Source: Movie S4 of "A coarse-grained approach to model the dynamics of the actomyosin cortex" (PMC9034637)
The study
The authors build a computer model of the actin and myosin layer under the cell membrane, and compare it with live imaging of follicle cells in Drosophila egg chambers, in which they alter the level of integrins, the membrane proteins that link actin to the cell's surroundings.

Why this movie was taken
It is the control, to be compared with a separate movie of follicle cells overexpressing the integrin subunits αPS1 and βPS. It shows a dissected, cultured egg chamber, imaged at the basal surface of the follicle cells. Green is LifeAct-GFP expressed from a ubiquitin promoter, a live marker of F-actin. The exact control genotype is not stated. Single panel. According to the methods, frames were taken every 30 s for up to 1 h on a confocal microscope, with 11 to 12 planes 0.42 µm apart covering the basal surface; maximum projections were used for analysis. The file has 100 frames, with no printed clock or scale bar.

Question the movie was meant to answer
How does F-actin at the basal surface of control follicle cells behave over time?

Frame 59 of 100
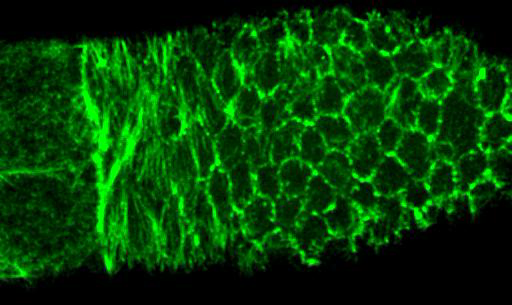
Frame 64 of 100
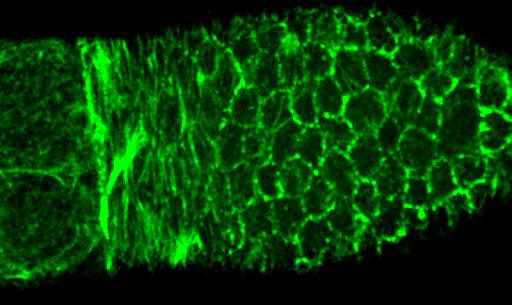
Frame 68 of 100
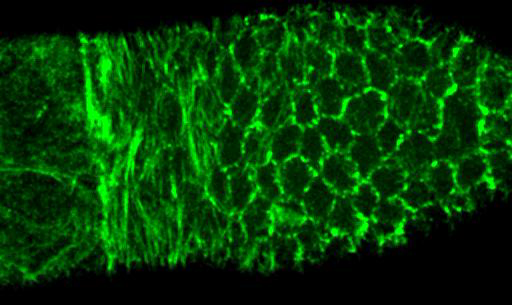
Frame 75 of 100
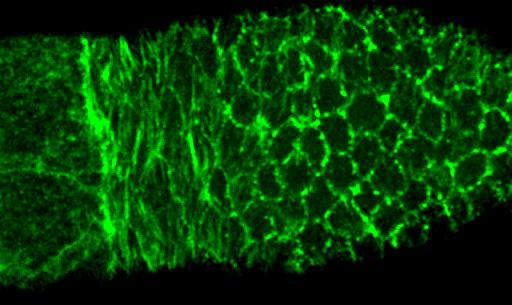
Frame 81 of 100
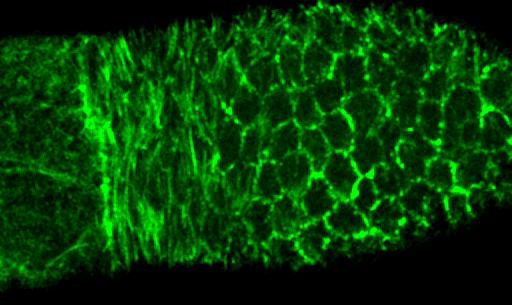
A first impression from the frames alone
The oblique bundle loses its root after its strongest compaction and swings toward the circumferential direction. Seen: the bundle is strongly tilted and rooted at the boundary through all earlier pulses. It is very dense and shortened at frames 63-64, narrows at 66, and by 68 its root has faded. The remnant at 68-77 stands visibly steeper, closer to the circumferential fibres, and no comparable oblique bundle re-forms there by frame 100. Inference: the root anchor failed or was disassembled under high load, ending a recurrent pulse site, and the tilt had been imposed by that anchor. The notes record the root loss but not the realignment or the lasting end of the site. This bears on the study's question, because integrin level could set when such an anchor fails.

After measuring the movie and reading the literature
Slanted actin bundle loses one limb for good
In one fly egg chamber (one bundle, one movie), a slanted actin bundle attached to the front edge of the cell layer loses its attached limb over a few minutes and does not clearly rebuild in the remaining third of the movie, while a steeper strand that was already beside it stays and drifts only modestly.

This rests on one bundle in one movie, and the tests that would reveal a cause (integrin or myosin label, force, z-stack, a second control) cannot be run.

At the anterior edge of the columnar follicle cells a slanted actin bundle, joined to the bright boundary cable, is visible for the first two thirds of the movie. The first reader saw it compact, lose its root and swing towards the circumferential direction for good. The root loss and lack of return hold; the swing of the whole bundle does not.

The end touching the boundary dims first, from 254 to 114 between frames 63 and 67, while the middle of the limb is still near 250; the limb then fades over a few frames. Median bright oblique signal drops from 527 to 100 and stays low to frame 100. The drop appears at all 15 thresholds tried, but early and late frames separate completely at only 6. Drift, focus, bleaching and repeated frames do not explain it.

Whether this follows the strongest pulse depends on the measure. Total brightness peaks at frames 62-65, with clipping. The amount of oblique fibre peaks at 51-56, and six earlier peaks were not followed by loss.

The steep remnant is not the old limb in a new position. From frame 62 to 71 two ridges run side by side, limb at x 111-116 and strand at x 124-126, joined above into a Y. The limb fades where it stands. A simulated swing would have been followed, though coarsely. Against this, the remaining strand shifts 8-10 pixels and its distal part steepens from about 22 to about 10 degrees, partly before and partly after the loss. So a modest rotation of the distal part is real. Box tilt falling from 15 to 1 degrees overstates it, because one limb is gone.

The best description is in-place loss of one limb of a forked bundle. Ordinary disassembly is the likeliest cause, but that is inference. Anchor failure predicts recoil; none is seen, though one faster than a frame would be missed. Basal withdrawal of leading anterior cells (PMC10112906) could also remove the root, since the neighbouring cable is remodelled at the same time. Weak actin pulses continue nearby.

The source paper uses this movie only for intensity oscillations; neither its text nor Fig 6 shows the bundle. Its model includes release above a tension threshold. Turnover and one-ended collapse of follicle-cell stress fibres are known (PMC8610420), as are collapse without integrins and fusion with selective loss in cultured cells. Movie S5 shows no clear counterpart. It is a minor example of known fibre turnover.

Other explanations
1. Anchor failure under load with release and rotation (the reader's view), about 13%. For: root end dims first, soon after the brightest phase; the distal part moves and steepens afterwards. Against: no retraction of the limb tip (x~107-109 near y191 up to frame 67), slow fading, limb never seen at intermediate positions, steep strand already there, oblique signal was larger 10-15 frames earlier without failure. Recoil faster than one frame cannot be excluded; load and anchor unmeasured.
2. Root left the imaged planes, or leading anterior cells ingressed, about 15%. For: leading centripetal cells thin and lose basal contact at this position and approximate stage (PMC10112906); the boundary cable beside the root also fades and is remodelled at 64-75. Against: stable sharpness and mean, cable bright again at the same place by 76-78, adjacent strand stays visible. No z-data, so not excluded.
3. Slow drift of anterior fibres to circumferential as sole cause, about 5%. For: tilt declines gradually before 62. Against: neighbouring x135 tiles change only by 1-7 deg, in mixed directions; final loss is within about 5 frames.
4. Imaging artefact, about 2%.

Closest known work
Nearest: PMC8610420 (opened, keyword passages): live single stress fibres in follicle cells with finite lifetimes (half-life 34 min), disappearance by collapse from the rear, and shortening and disappearance when migration is blocked. Same: one-ended loss and turnover of individual fibres in this tissue. Differs: migratory stage 7, myosin and paxillin labels, no fork.
PMC7263567 (opened, keyword passages): without integrins stress fibres shorten and collapse, detached fibres still oscillate, and control cells reorient fibres around mutant clones. Differs: mutant cells.
PMC4714978 (opened, keyword passages): in cultured human cells arcs fuse into thick bundles, while fibres not under tension are disassembled by cofilin. Same: fusion and selective loss. Differs: system, and tension was measured there.
PMC7174421 (opened, keyword passages): circumferential supracellular fibres at stages 9-10B as the norm.
PMC10112906 (opened, keyword passages): leading centripetal cells constrict basally and leave the basement membrane; possible cause, not this actin event.
Left as new: only the single example of a forked, boundary-rooted bundle at the anterior edge losing one limb.

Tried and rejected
Drift, focus loss, bleaching and repeated frames rejected. Swing of the whole bundle tested by kymographs, ridge tracing, peak positions at several heights and a synthetic swing control; rejected as the main event, though modest movement of the remaining strand is real. Fixed-box tilt alone would falsely support a swing because it mixes two limbs of changing brightness. Withdrawn from my first version: that the loss follows the strongest pulse by every measure (oblique signal peaks at 51-56), and that early and late oblique counts separate cleanly (only 6 of 15 settings). Larger tilt steps exist elsewhere. No single dominant period. S5 off-axis measure does not identify a counterpart. Bundle shortening not measured.

